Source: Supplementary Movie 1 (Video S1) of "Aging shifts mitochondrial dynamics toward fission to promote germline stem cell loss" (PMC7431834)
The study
The authors compare the shape, fusion and fission of mitochondria in germline stem cells (GSCs) of young and old fly ovaries, and test how altering fusion or fission affects these cells. GSCs sit at the anterior tip of the germarium, touching niche cap cells.

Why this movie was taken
It is the young example (1-week-old females); a matching movie shows 8-week-old GSCs. The age is not printed in the frames and is taken from the file's caption and order. Live dissected nos>mito-gfp ovarioles (Mito-GFP expressed in the germline), stained with Hoechst, were filmed by lattice light-sheet microscopy, 100 z-sections per time point. The frames are computed 3D surfaces, not raw fluorescence: purple, mitochondria; yellow, mitochondria classed as fragmented (below 0.05 µm³); red, cap cell, from Hoechst signal; Hoechst in other cells was removed. One panel; the first 10 time points, about 2 s apart by the caption; printed clock 0 to 22.239 s. Scale bar 2 µm.

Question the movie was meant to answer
How do mitochondria in a young GSC change in shape, number and connection over some twenty seconds?

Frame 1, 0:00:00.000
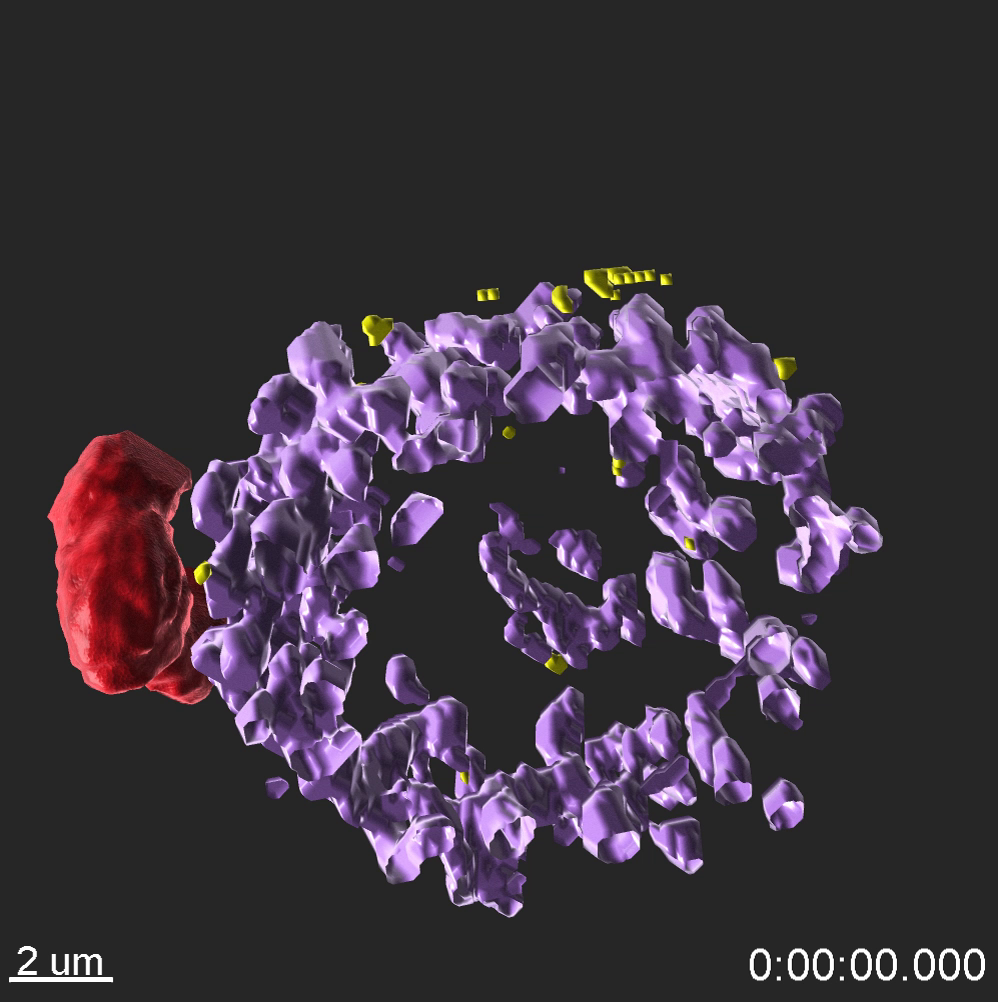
A germline stem cell (GSC) sits against a cap cell of its niche, and its mitochondria form a nearly complete shell around a mitochondria-poor centre about 5 to 6 µm wide. That centre is almost certainly the nucleus, whose Hoechst signal was removed. In this niche, cap cells hold GSCs by E-cadherin adhesion and supply the BMP signal that keeps them undifferentiated (PMC5818006). Mitochondria are continually joined by Marf (outer membrane) and Opa1 (inner membrane) and cut by Drp1, so their shape reflects the balance between fusion and fission. The movie asks how far that balance reshapes the network in a young cell within some twenty seconds.

At the start, most of the rendered mitochondria lie in large, branched, lumpy masses, packed most closely on the side facing the cap cell. Away from the niche, the mitochondria are more separate short rods, one pair linked by a thin bridge. A curved, branched mitochondrion also lies across the nuclear region, probably above or below the nucleus. Only a dozen or so pieces count as fragmented. Several sit in a level row along one outer flank, probably where the imaged volume ends and cuts mitochondria short. The small fragmented pool fits a well-joined network, but one frame cannot show rates. Other work saw mostly small, punctate mitochondria in GSCs (PMC7876242), and surface rendering can merge close neighbours, so contact here does not prove a shared matrix.

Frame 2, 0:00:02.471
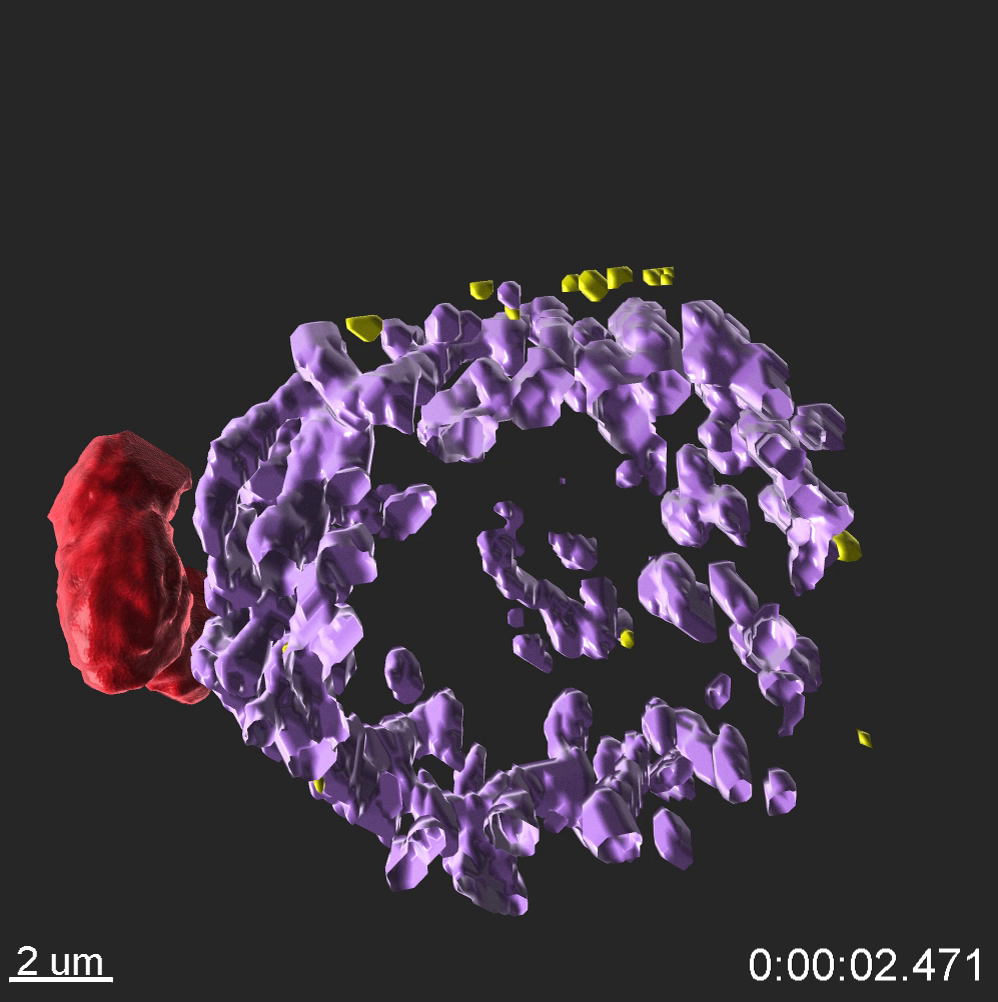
The GSC's mitochondria both part and join within 2.5 s, while the shell around the presumed nucleus keeps its overall layout. On the side away from the niche, the thin bridge is broken, leaving a small isolated piece, and the rod that carried it now abuts a neighbouring shell arm, as if it swapped partners. Two rods joined at their base have lost that link, though their sides still meet. The curved mitochondrion across the nuclear region has lost the side branch on its niche-facing flank, which now appears as two detached pieces. In the other direction, a lone mitochondrion on the niche-facing side now touches the shell, and several fragments along the inner edge are no longer distinct, perhaps absorbed by neighbours.

The separations would fit Drp1 cutting thin necks and the new contacts Marf-mediated docking, but a neck thinning below the surface threshold, or mitochondria shifting by a few hundred nanometres, would look the same. Roughly a dozen pieces still count as fragmented, so gains and losses appear near balance. These links need to persist in later frames before they count as fission or fusion.

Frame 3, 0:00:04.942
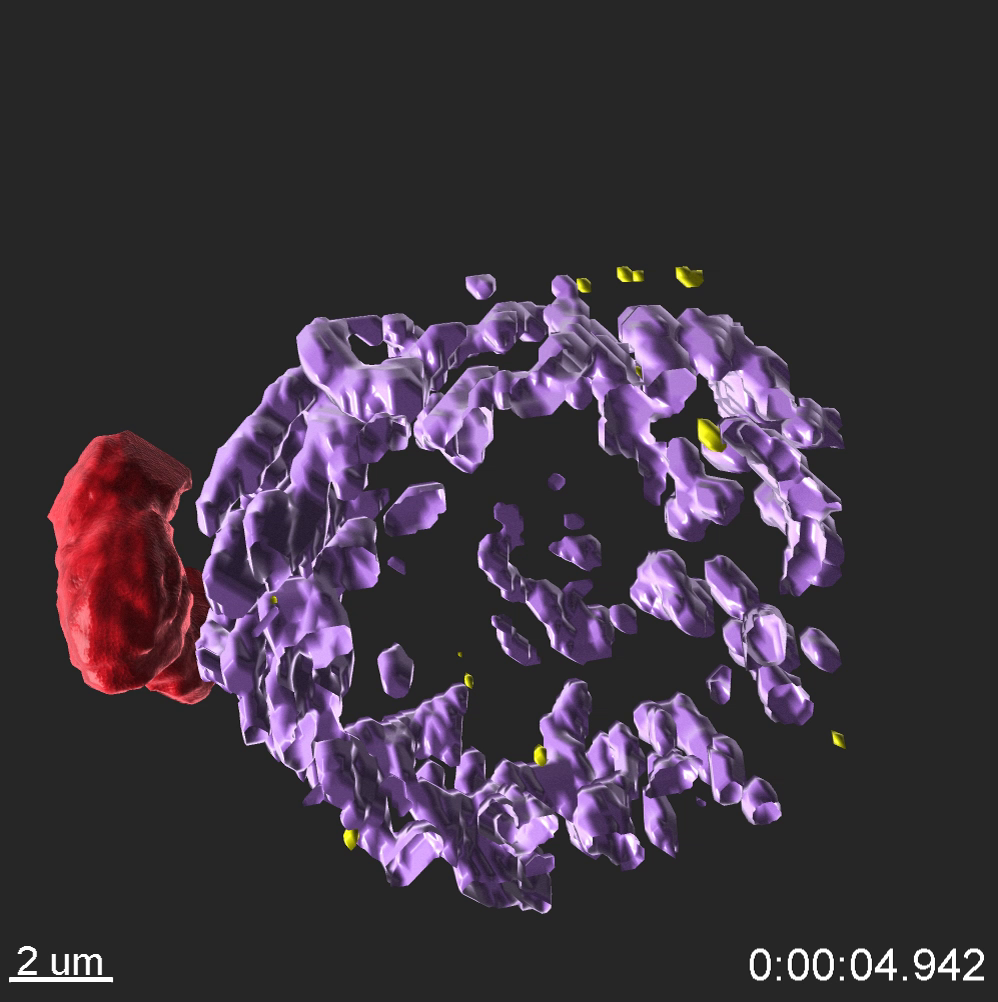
The GSC's mitochondria keep exchanging contacts, and this interval begins to separate lasting changes from brief ones. On the niche-facing side, the lone mitochondrion that touched the shell is free again, so that contact was probably brief apposition or docking, or a surface-threshold effect, rather than completed fusion. Away from the niche, the small piece left by the broken bridge stays isolated, which makes real fission there more plausible. The two rods that lost their basal link have not regained it, but their sides still meet, so whether they truly parted is open.

Over the nuclear region, the curved mitochondrion remains, but two small pieces beside it now form one short rod. Along the shell's outer edge, a fragment is replaced by a link that closes a small loop between neighbours, a candidate fusion. New fragments appear at the inner edge and away from the niche, leaving about a dozen in all. The fragmented pool therefore seems to turn over without accumulating, although pieces near the volume cutoff can change class without any fusion or fission.

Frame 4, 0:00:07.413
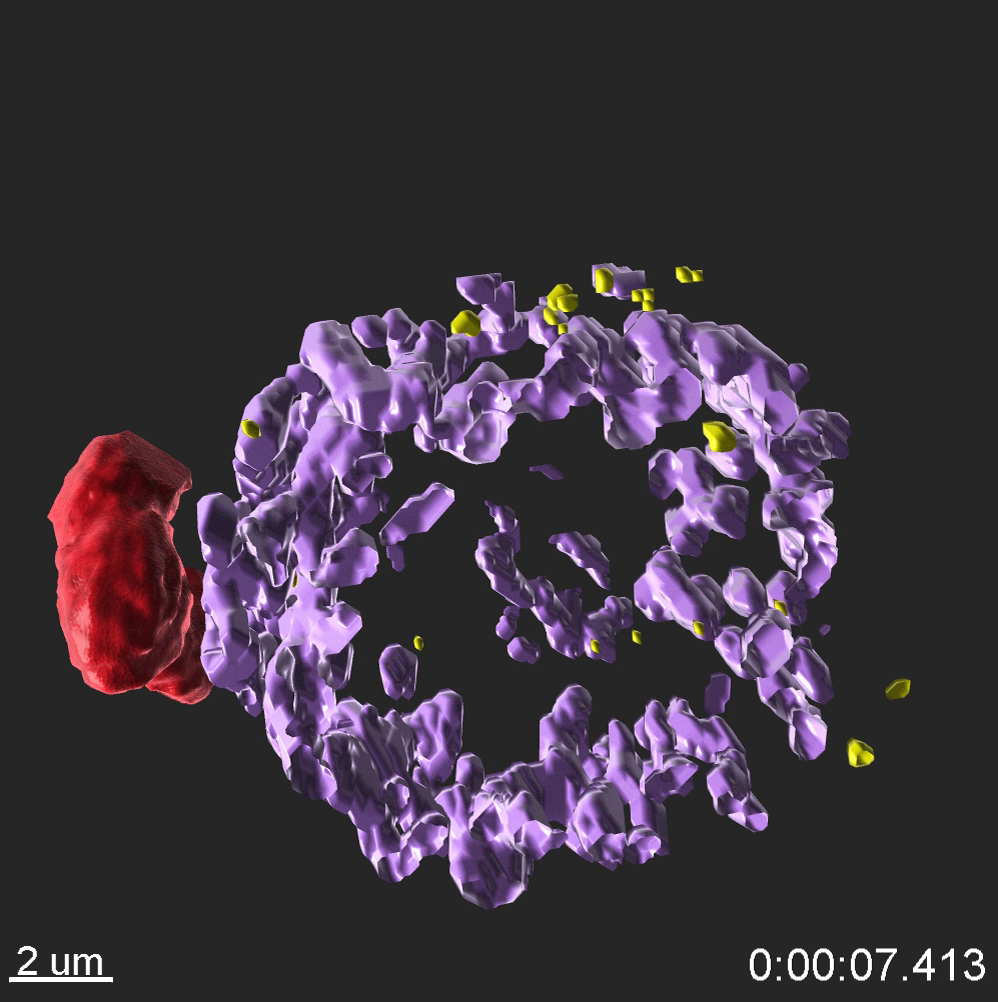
The GSC's mitochondria are still trading contacts, but this interval leans toward fragments: roughly 17 pieces now count as fragmented, up from about a dozen. Many lie along the shell's outer edge, with others beside the curved mitochondrion. Drp1-driven fission could contribute, but several new pieces have no obvious parent, and small mitochondria near the detection or volume cutoff may simply have been picked up, so one rise is not a shift in balance.

On the niche-facing side, a long outer mitochondrion now has a gap. Away from the niche, larger mitochondria gain neighbours instead: an oval that had been free now lies against the branched mitochondrion, one of the two rods that lost their basal link meets it at its lower end, and the oval beyond a shell arm now continues that arm. Any of these could be docking or mere crowding. Over the nuclear region, two neighbouring pieces now form one elongated body. The short rod noted there earlier is two pieces again, the inner one just reaching the curved mitochondrion, and the small loop on the outer edge appears open, which weakens both as fusions. The piece left by the broken bridge stays separate, though it now lies very close to the shell arm.

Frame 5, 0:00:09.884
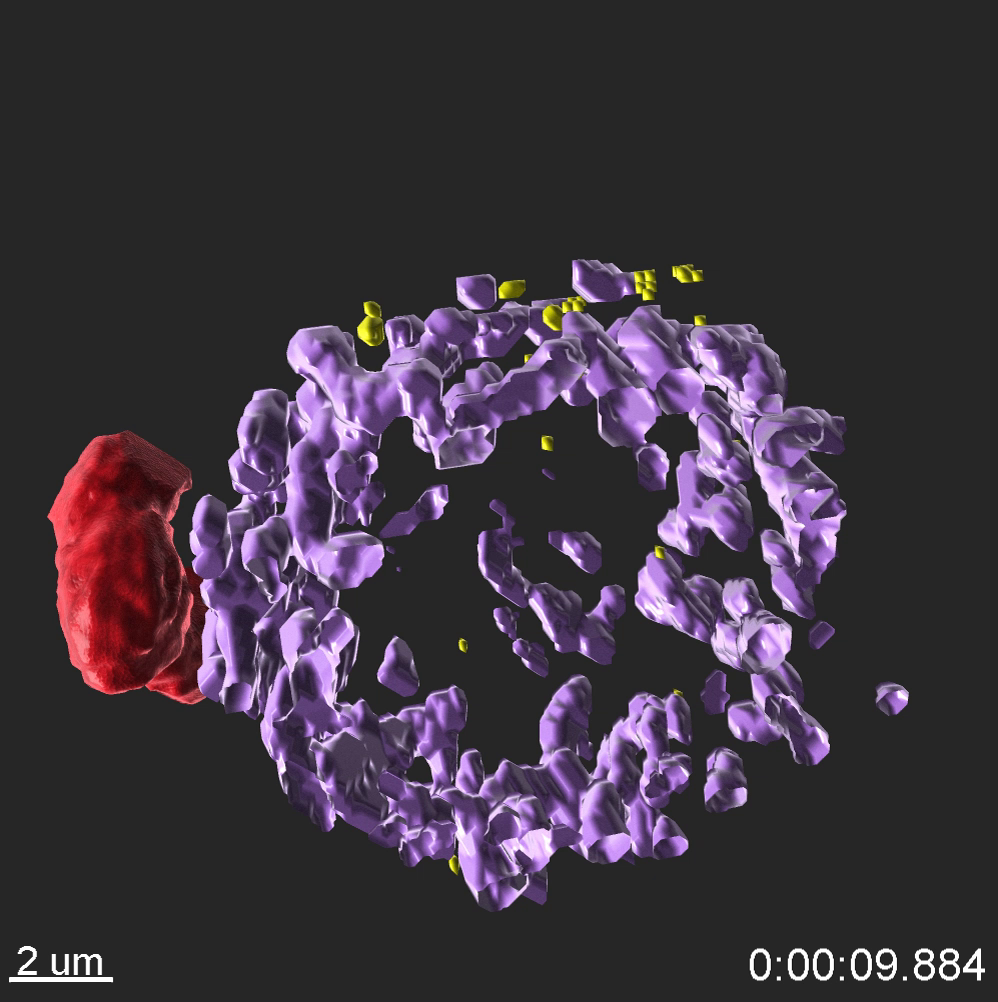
The GSC's mitochondria both part and join on the side away from the niche, and the fragmented pool does not grow: about 15 pieces are classed as fragmented, against roughly 17 before. The previous rise therefore looks like fluctuation rather than a shift toward fission.

The clearest break is at the end of a shell arm, whose tip now lies apart as a short rod too large to count as a fragment. Drp1 cutting a narrow neck would produce this, though the neck may only have dropped below the surface threshold. In the other direction, the rod that lost its basal link in the first interval now runs broadly into the branched mitochondrion, a candidate rejoining that weakens the earlier parting as fission. The oval beside the branched mitochondrion no longer stands out, and only a smaller piece lies free there; whether the oval left or was absorbed is unclear. Outside the shell, two fragments are replaced by one larger body; they lay about 1.5 µm apart, so reclassification of one and loss of the other is likelier than fusion.

Over the nuclear region, the curved mitochondrion narrows midway, a possible future break. The piece left by the broken bridge remains separate, close beside a neighbouring rod.

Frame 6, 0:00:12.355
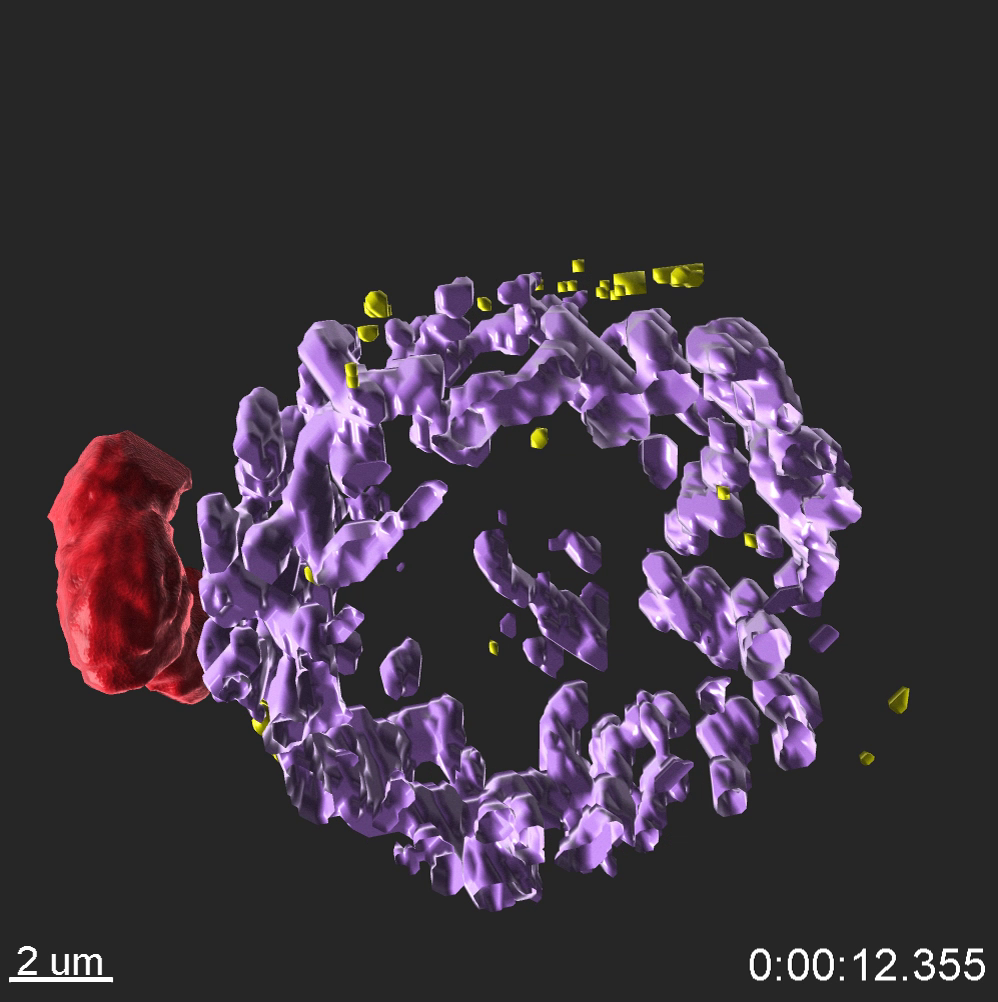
The GSC's mitochondria gain joins within the network as smaller pieces multiply at its margins. Away from the niche, a short free rod and a lobe formerly beside the branched mitochondrion now make one elongated body, a candidate Marf-mediated docking or fusion, although similar contacts here have reversed within one interval. The piece left by the broken bridge now abuts this body. On the niche-facing side, a thick lobe now reaches the rod projecting toward the nuclear region.

The curved mitochondrion has not broken at its narrow waist, which looks thicker, so that narrowing was not committed fission. Its side arm has changed shape, but the abrupt straight edge there, close to the line where a neighbouring piece has kept ending, suggests a reconstruction boundary rather than a cut.

About 20 pieces now count as fragmented, up from roughly 15. Along the outer edge, fragments replace the larger body, and the outlying mitochondrion farthest from the niche now falls below the cutoff, with another fragment nearby. Fission could contribute, but unstable detection of small, dim pieces is at least as likely.

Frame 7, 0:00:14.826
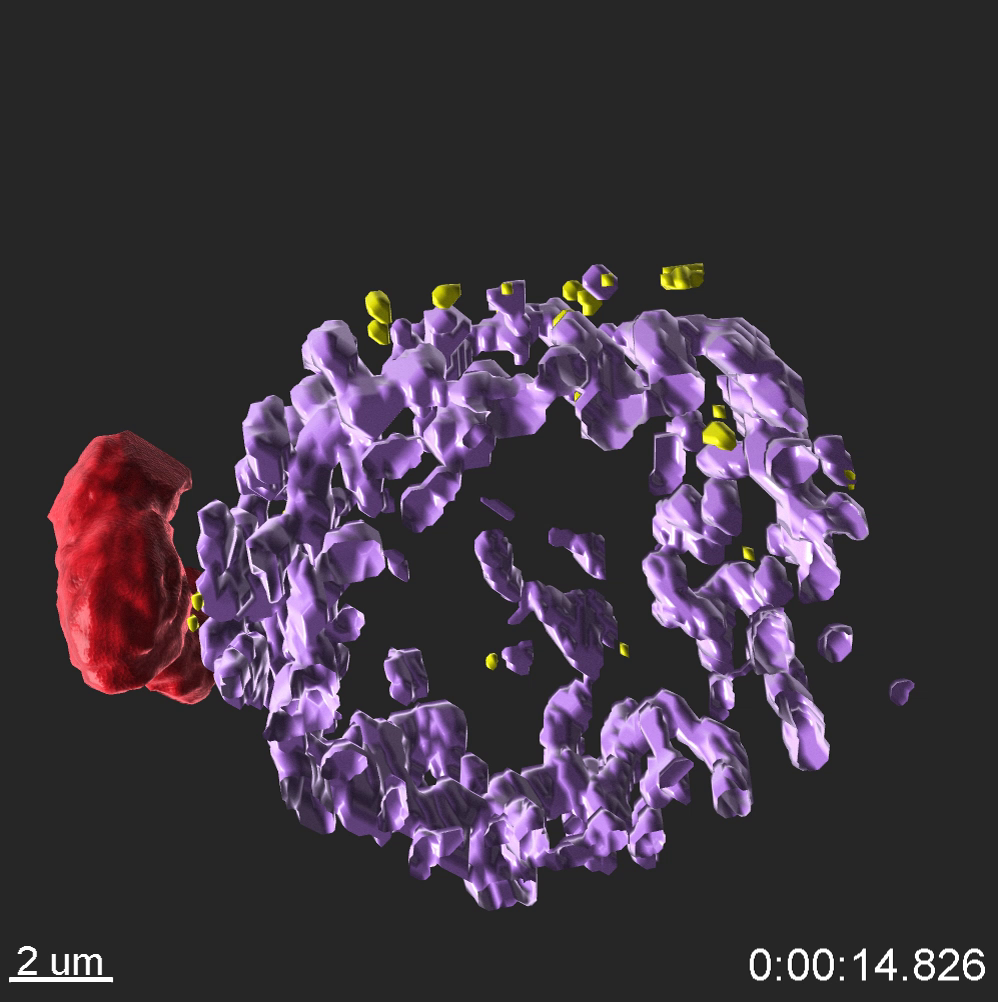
The GSC's mitochondria swap partners rather than simply breaking up. On the niche-facing side, the rod projecting toward the nuclear region has left its narrow-necked base and now meets a neighbouring lobe of the shell. Paired fission and docking would do this, as would a small shift of the rod between close neighbours.

Away from the niche, the piece left by the broken bridge is tied to the branched mitochondrion again by a thin thread, near where the bridge first ran. This weakens the first break as completed fission: the tubule may have refused, or may have stayed joined below the surface threshold. A previously separate rod now continues an arm of the shell as one arch, a candidate fusion. The elongated body formed there earlier persists, which modestly strengthens that joining.

Over the nuclear region, the curved mitochondrion has a side branch on its niche-facing flank again, where a detached small piece lay. Its lower end now touches a rod of the shell, while its upper limb hangs on by a very thin contact at most.

About 18 pieces count as fragmented, against roughly 20. The outlying mitochondrion is back above the cutoff without any partner to fuse with, so the class switch reflects measured volume, not fusion.

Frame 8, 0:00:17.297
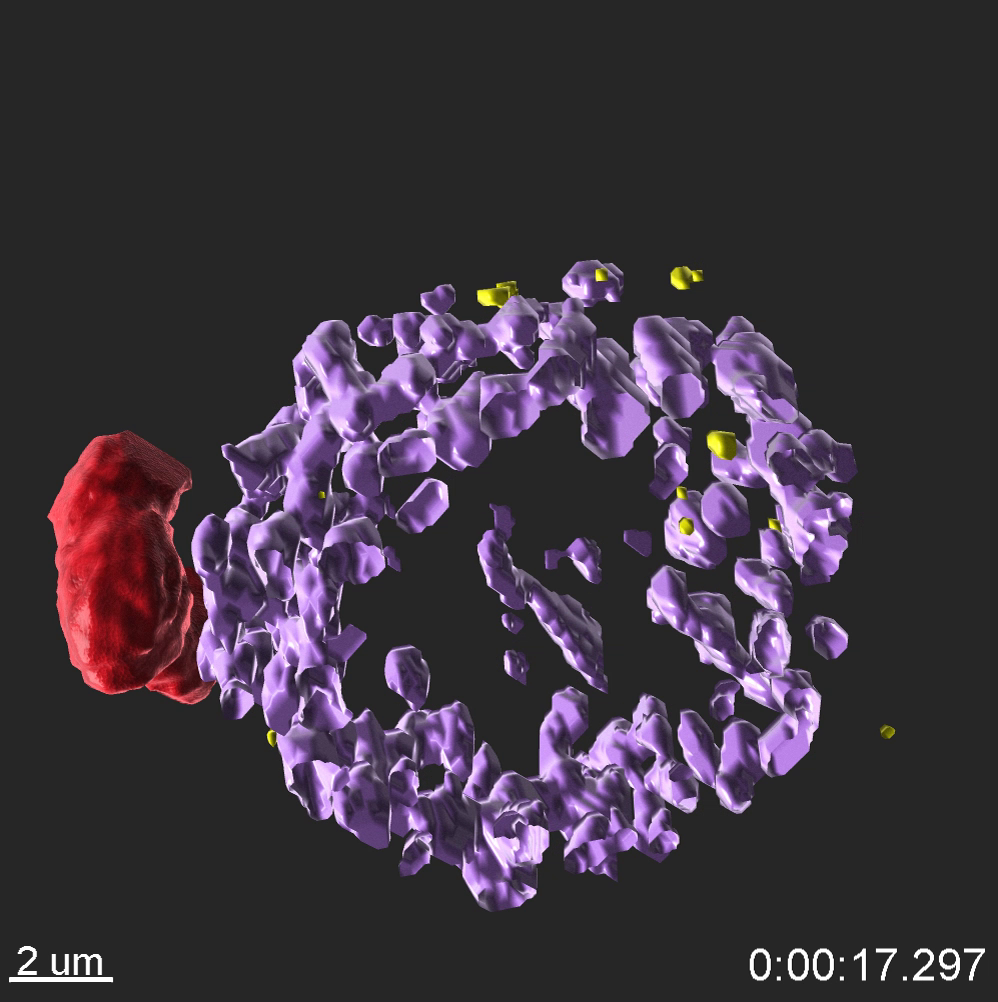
The GSC's mitochondria undo several recent joins, yet the fragmented pool shrinks to about 11 pieces from roughly 18, so much of the separation yields rods rather than fragments. On the niche-facing side, the rod that had met a neighbouring lobe is free again. Away from the niche, the arch has opened into separate rods, and the thread to the piece left by the first broken bridge is gone. Over the nuclear region, the curved mitochondrion has lost both its contact with the shell and its side branch, which lies beside it as a small piece. These joins lasted only an interval or so, which favours transient docking or merged surfaces over completed fusion.

The branched mitochondrion away from the niche sheds a lobe and now runs into a distal rod, forming one long hooked body. The body that had carried that rod is left as a barely touching oval. Fission plus docking could produce this exchange, as could sub-micrometre movement.

The curved mitochondrion's upper limb looks more firmly attached, so its near-break was not committed fission. Beyond the shell, only one fragment remains, about 0.8 µm from where the outlying mitochondrion lay, so it may be that mitochondrion shifted and reclassed, or a neighbour.

